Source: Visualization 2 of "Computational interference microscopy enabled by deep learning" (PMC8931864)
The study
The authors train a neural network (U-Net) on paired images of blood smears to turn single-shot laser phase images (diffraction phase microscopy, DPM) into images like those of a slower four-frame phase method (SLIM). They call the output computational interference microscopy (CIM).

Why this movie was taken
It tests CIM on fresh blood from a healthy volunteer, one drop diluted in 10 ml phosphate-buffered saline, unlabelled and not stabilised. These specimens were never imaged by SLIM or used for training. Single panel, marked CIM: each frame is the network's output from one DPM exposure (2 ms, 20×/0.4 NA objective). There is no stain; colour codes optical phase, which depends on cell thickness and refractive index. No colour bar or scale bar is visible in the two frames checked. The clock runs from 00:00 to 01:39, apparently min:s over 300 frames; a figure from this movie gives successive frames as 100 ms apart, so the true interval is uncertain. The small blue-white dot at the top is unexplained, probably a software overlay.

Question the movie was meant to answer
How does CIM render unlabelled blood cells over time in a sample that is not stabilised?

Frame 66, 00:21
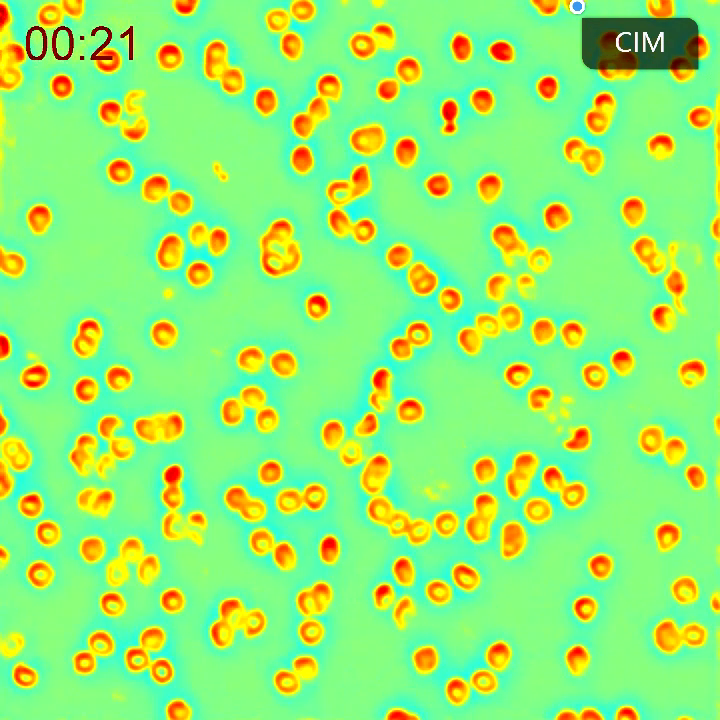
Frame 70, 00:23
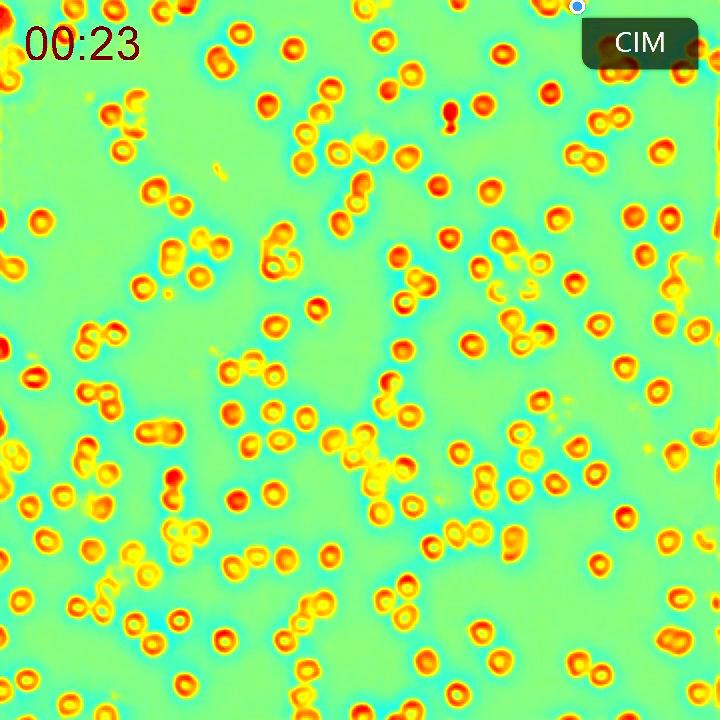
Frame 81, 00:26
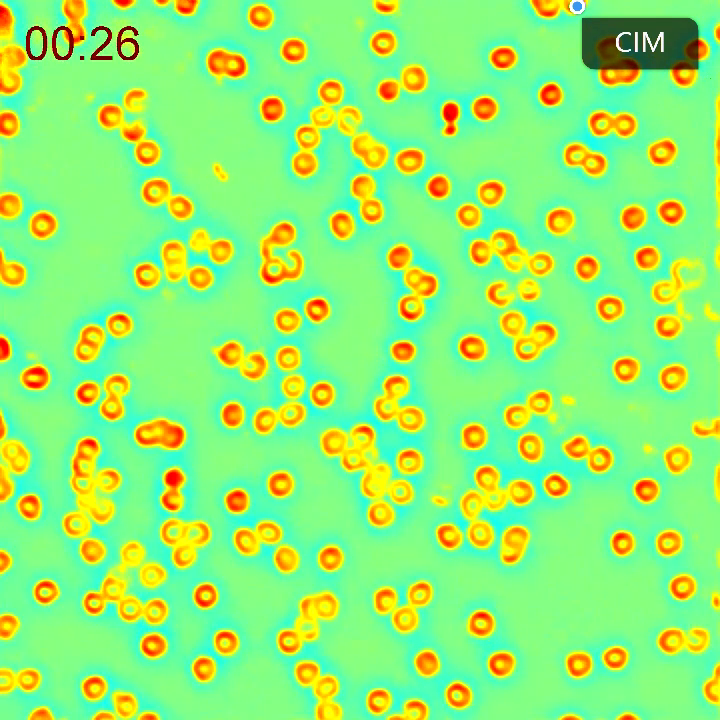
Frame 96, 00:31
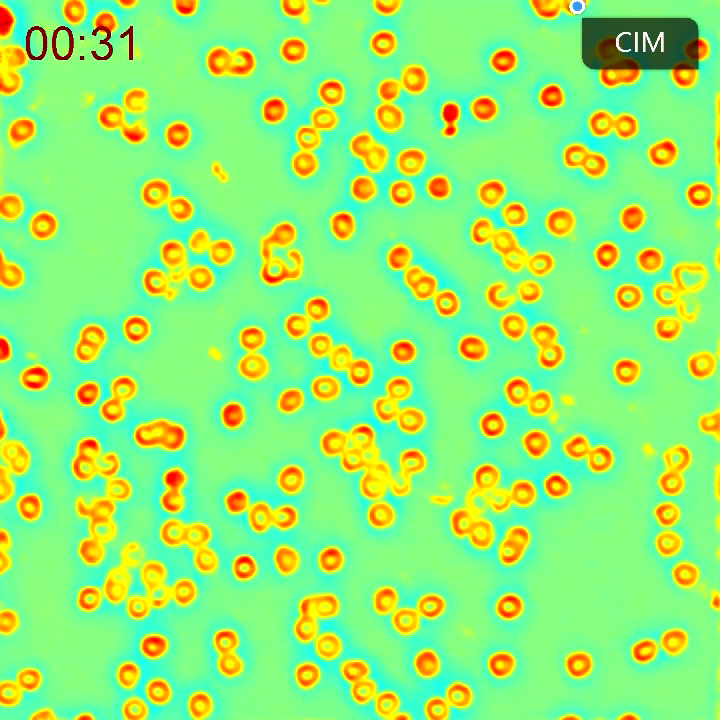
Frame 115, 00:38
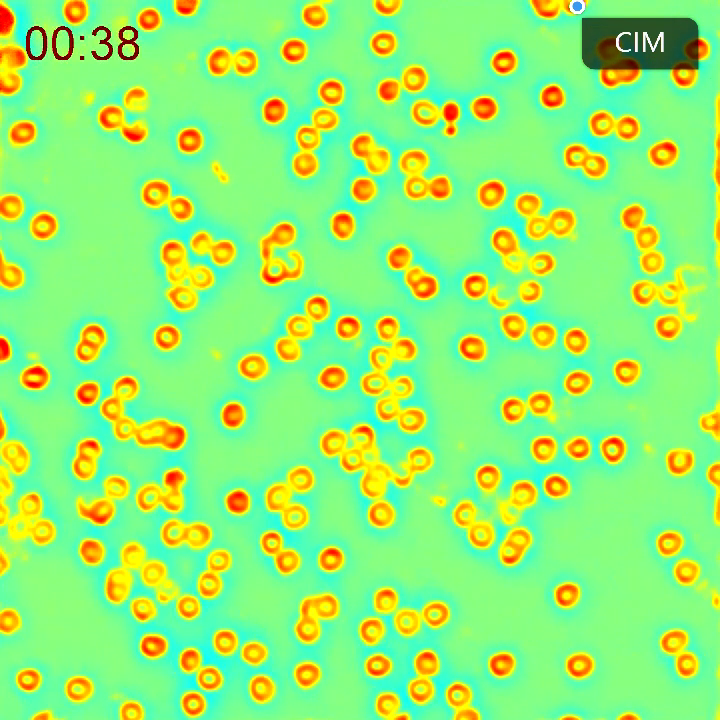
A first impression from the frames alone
After the first surge, one disc travels a slow, decelerating arc back into the place a group member occupied before the surge. Seen: before 00:21 the group has four discs, one on its far side. Right after the surge only three are present and one sits at the top. From about 00:22 to 00:38 that disc swings round the lower stuck disc, by roughly one and a half cell widths in total. It covers less ground in each interval and stops almost exactly where the fourth disc had been. Part of the path runs toward the bottom of the field, while nearby loose cells drifted sideways and toward the top. Inference: a loose disc may have been rolled by flow into a sheltered resting place beside its partner, or a displaced cell may have been pulled back slowly by a membrane tether. The second would be a relaxation much slower than the one-to-two-second recovery of the other stuck cells. The site is vacant again after the second surge, so the hold is weak. The notes do not describe this slow path.

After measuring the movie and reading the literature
Flow slowly swings a held red cell
After a jolt of flow, one red blood cell (one case) stays close beside a stuck neighbour and swings slowly round it at a nearly fixed distance until it points roughly downstream, ending in the place where a cell sat before the jolt.

A drop of healthy blood in saline leaves many red cells stuck to the chamber floor while loose cells drift past. At clock 00:21 a surge sweeps the field upward. The first reader noticed one disc that afterwards moved slowly back into a vacant place beside a stuck disc.

The motion is real, in one disc. I inverted the colour map, located the discs and followed this one frame by frame. Between frames 67 and about 116 it travels 55 px, over two cell widths, and rests about 2 px from where the right-hand member of the group had sat. It slows on the way, though not smoothly.

Its path bends round the lower stuck disc. The distance between centres shrinks from 41 to about 31 px in five frames, then stays 30.9 +/- 1.0 px while the angle turns from 94 to about 15 degrees. It does not keep its distance to two other stuck discs. A freely fitted circle, however, is centred some way off the partner's centre, so the pivot is approximate. In frames 67-69 nearby free cells still rush upward while this disc moves down: something holds it.

Flow helps turn it. Later drift runs rightward and slightly up, 10-20 degrees, near where the disc settles. A disc kept at a fixed distance must slide partly downward when pushed right, so that direction needs no pull. A model with flow plus a restoring term fits three windows to 4.7 degrees, and 9 of 9 time-shifted flows do worse.

Several results speak against a simple vane. Flow alone needs a different strength in each period and transfers poorly; in the last window a quarter of shifted flows do as well. The combined model wins only two of three held-out windows. Before the surge, the right-hand disc did not follow the flow direction around frames 10-16. Other pairs do not generalise it: 5 of 16 follow flow. The hold itself, whether tether, turning contact patch or shelter, is untested.

Two points in the original reading change. The vacancy after the second surge does not show a weak hold: a disc again stands above the partner. And 'back' is only slightly favoured: fixed-distance partners and phase suggest the returning disc is the right one, shortest step suggests the top one.

The source paper does not mention this. Red-cell tethers on glass and one-end-anchored particles aligning with flow are known, so this is a modest single example of familiar mechanics.

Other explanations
(1) Pure slow relaxation of a tether to a set place, no flow steering: 0.15. For: exponential fits the arc, a restoring term is needed, spring only wins one held-out window. Against: worse over all windows, shifted flow is worse in 9 of 9. (2) Loose disc rolled round C into a sheltered place without a bond: 0.12. For: typical contact spacing is near 26 px, close to 31; the off-centre arc is compatible. Against: it recoiled against the stream and stayed over 180 tracked frames, while 10 of 10 linked passing discs after the first surge left within 10-34 frames; those links can contain errors, and passers used the other side of C or stayed farther out. (3) Several discs in succession: excluded for 67-249. (4) Network, display or stage artefact: 0.03; about 60 stuck discs relax by only about 4 px together. Identity is separate. D = A (top disc): shortest step, 27 against 55 px. D = B (right disc): before the surge A kept its distance to L (SD 0.39 px) and not to C (1.9), while B kept it to C (0.46) and not to L (2.4), and D keeps it to C and not L; phase is also nearer B (50.3 against 45.5; D 54.1, with L and C up 3-5). About 60:40 for B.

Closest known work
PMC8228733 (opened by passages): review citing Hochmuth et al., red cells adhered to glass in shear flow form evaginations and tethers that lengthen above about 0.15 Pa. Same: red cells held by extensible attachments in flow. Differs: cell to glass, tether growth. PMC10620997 (opened by passages): elongated colloids stuck at one end turn in plane to align with flow. Same: weathervane mechanics. Differs: rigid particles, stepped flow. What is left as new: one disc beside one stuck red cell, turning with changing drift after a surge. Not opened, seen only as search results: PMC4928115 (neutrophil tethers), PMC9763627 (red-cell doublet cross-bridge model).

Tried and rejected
Flow-only vane with one gain for the whole movie: 11.8 deg, rejected as complete. Fixed-angle exponential: fits the arc, transfers at 11.1 and 28.7 deg. A pivot exactly at C's centre: not supported by a free circle fit; the same fit on B is too loose to use. Generality: of 18 candidate pair-windows, 2 are the C pair; of the other 16, 5 correlate with flow at 0.67-0.86, the rest are weaker, and 2 are negative (-0.75, -0.44), so 11 of 16 do not support a common hinge rule. The detector double-marks rings (spacing peak 11-14 px). Flow after the second surge came only from a short nearest-link estimate. The first script returned nothing and was rerun.

